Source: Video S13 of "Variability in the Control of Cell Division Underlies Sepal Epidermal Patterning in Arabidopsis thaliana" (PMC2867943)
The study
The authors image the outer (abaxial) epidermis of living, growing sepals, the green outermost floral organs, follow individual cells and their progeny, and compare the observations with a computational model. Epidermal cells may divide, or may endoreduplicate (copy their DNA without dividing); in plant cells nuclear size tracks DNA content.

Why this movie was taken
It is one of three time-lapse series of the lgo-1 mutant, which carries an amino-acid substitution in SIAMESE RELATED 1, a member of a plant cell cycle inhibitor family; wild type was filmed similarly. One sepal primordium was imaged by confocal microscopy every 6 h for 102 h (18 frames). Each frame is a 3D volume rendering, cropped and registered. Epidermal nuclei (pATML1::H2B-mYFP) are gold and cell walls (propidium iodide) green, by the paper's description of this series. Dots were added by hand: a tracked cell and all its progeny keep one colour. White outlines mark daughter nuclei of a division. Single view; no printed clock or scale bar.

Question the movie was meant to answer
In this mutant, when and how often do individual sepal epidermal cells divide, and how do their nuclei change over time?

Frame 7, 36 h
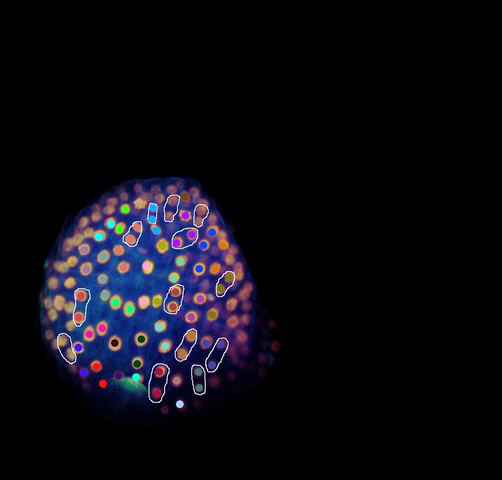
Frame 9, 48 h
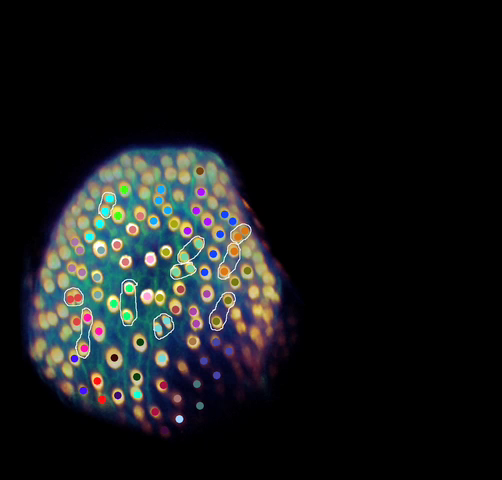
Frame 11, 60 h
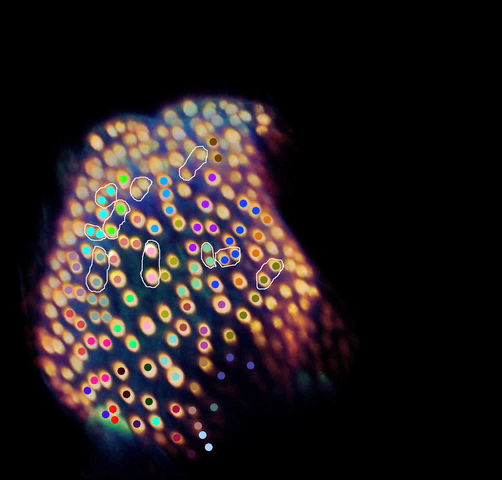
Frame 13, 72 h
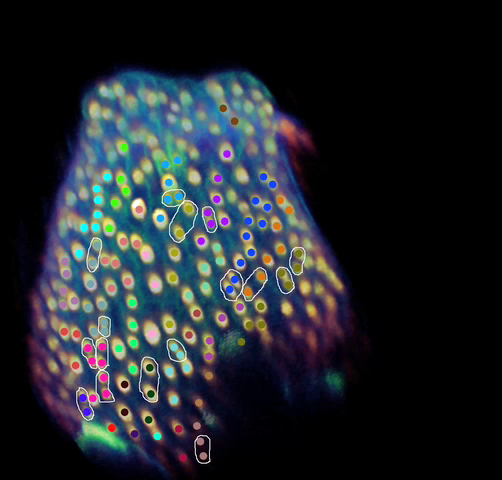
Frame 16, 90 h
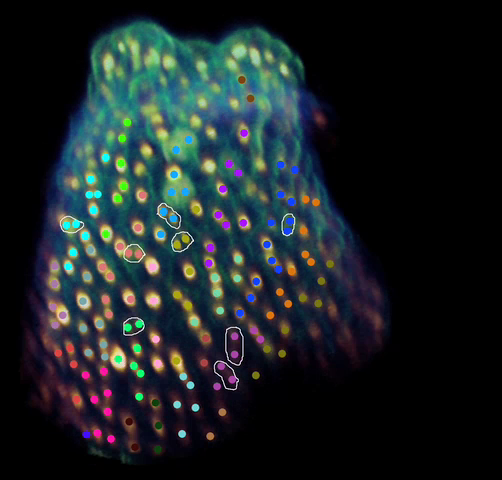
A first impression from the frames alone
Two probable stomata arise in parallel branches of one clone, separated by an undivided clone-mate. Frames: the two granddaughter pairs form by 36 and 42 h. One member of each pair later splits side by side (by 66 h and 72 h) and comes to sit in a rounded, diffusely glowing cell. The other members behave differently: one appears to lie between the two glowing cells without dividing from 36 to 102 h, and the other builds a large nucleus, divides by 78 h, and one of its daughters divides again by 90 h. Established: stomatal lineages use unequal sister fates and a one-cell spacing rule. Inference: cousins repeated the same asymmetric programme about 6 h apart, giving two spaced stomata from one founder, with the sisters keeping different cell cycle options. This suggests stomatal patterning and terminal guard cell division run in order although SMR1 is altered. It is one clone, and guard cell identity is inferred from the glow and orientation.

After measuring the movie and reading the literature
One founder cell yields two spaced stomata
In one mutant Arabidopsis sepal, one founder cell produced two likely breathing pores about 6 hours apart with an undivided clone-mate between them, much as the source paper had already shown for a wild-type clone.

Three things the first reader's interpretation needs were not tested and cannot be on these renderings: that the early divisions were unequal, that a spacing rule acted, and that the mutant matters. All that follows concerns one clone in one sepal.

Stomata form when a small precursor is set apart from a sister and later splits once into two guard cells. Following the sky-blue dots, one founder divides by 24 h; its tip-ward daughter divides by 36 h and its base-ward daughter by 42 h, leaving four cells in a row. The first and third split side by side by 66 h and 72 h, so 2 of 2 branches give one such pair. The second never divides to 102 h and stays between them. The fourth enlarges, divides by 78 h, and one daughter divides again by 90 h. The observation is confirmed.

Each pair sits in a rounded glowing body. Green signal between the nuclei is 1.4 to 2.3 times the surround from 72 h, although blur from the nuclei contributes and I measured no ordinary pair as a control. The authors mark similar pairs as guard cells in lgo-1 (Fig 5F) and wild type (Fig 2B). Guard-cell identity is therefore very likely, but inferred.

The interpretation is partly supported: terminal divisions that look like stomata do occur in order in this lgo-1 clone. Against unequal division, the four nuclei are the same size at birth. Whether the undivided cell has re-copied its DNA or waits in G2 cannot be told. Spacing may follow from geometry alone: if the tip-ward daughter of each lengthwise division becomes the precursor, a clone-mate must lie between.

One of five other movies opened, S14, has a clone with a similar line, but its tree differs, its second pair comes from a base-ward cell and that pair does not clearly glow. This counts against a fixed lineage or a tip-ward rule. The other four were not tracked clone by clone.

The source paper already shows the core in wild type. Fig S1C has one clone with two meristemoid divisions at 42 h and guard-cell divisions at 60 and 66 h, one relative endoreduplicating and another large cell dividing. Later work reports many stomata in lgo-2 sepals, SMR4 acting before the terminal division, and variable sister behaviour in leaves. What remains is one more ordinary example, in the mutant. A useful test is the position of the precursor relative to its sister across many clones with segmented walls.

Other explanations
1. Spacing is a by-product of lineage geometry: both branches divided lengthwise and the tip-ward member became the precursor, so U2 must lie between. Fits 2 of 2 branches here and needs no spacing signal. Against generality: in S14 the second pair comes from the base-ward member. As the full account of spacing in this clone: about 0.4, untested. Compatible with the best explanation. 
2. Ordinary pavement divisions, with glow from blur, internal tissue or debris. For: no pore, no wall, no ordinary-pair control. Against: the glow follows both pairs to 102 h and looks bounded to them. About 0.08. 
3. Annotation or registration error (the view shifts around frames 9-11). Against: dot positions stay ordered and continuous. About 0.03. 
4. lgo-1 alters the sister fates (L2 divides again because SMR1 is reduced). Not tested. Against: a large cell in the wild-type green lineage of Fig S1C also divides, at 60 h. About 0.1.

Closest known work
PMC2867943 (source, opened; Fig S1C) is nearest: same - one founder, two meristemoid divisions, two guard-cell divisions 6 h apart, other members enlarge or divide; differs - wild type, with measured areas. Left as new: one further example, in lgo-1. 
PMC5118908 (opened by keyword): lgo-2 sepals have many stomata; no lineages in the passages read. 
PMC11914061 (opened by keyword): leaf stomatal-lineage sisters variably divide or differentiate; other organ. 
PMC10016323 (opened by keyword): MUTE induces SMR4, a different family member, before the terminal division; SMR1 not mentioned in the passages returned. 
PMC10680605 (opened by keyword, no match for stomata, guard cell or meristemoid): lgo sepal live imaging. 
PMC8512303, PMC10881030, PMC4066587: abstracts only; asymmetric division, commitment, spacing.

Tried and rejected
Unequal sister nuclei at birth: not seen. Nuclear shrinkage of U2 at 102 h: measured, but set aside as an edge-measure failure because the image shows a large nucleus. Nuclear rank against the field: indicative only, since the dot detector includes false sites. Identical tree in S14: the spatial line repeats, the genealogy does not, and the second pair does not clearly glow. Match in S12: not tracked; the decoded file has 9 frames and the crop viewed shows no clearly glowing pair. A tip-ward rule: 2 of 2 branches here, contradicted by the second pair in S14.

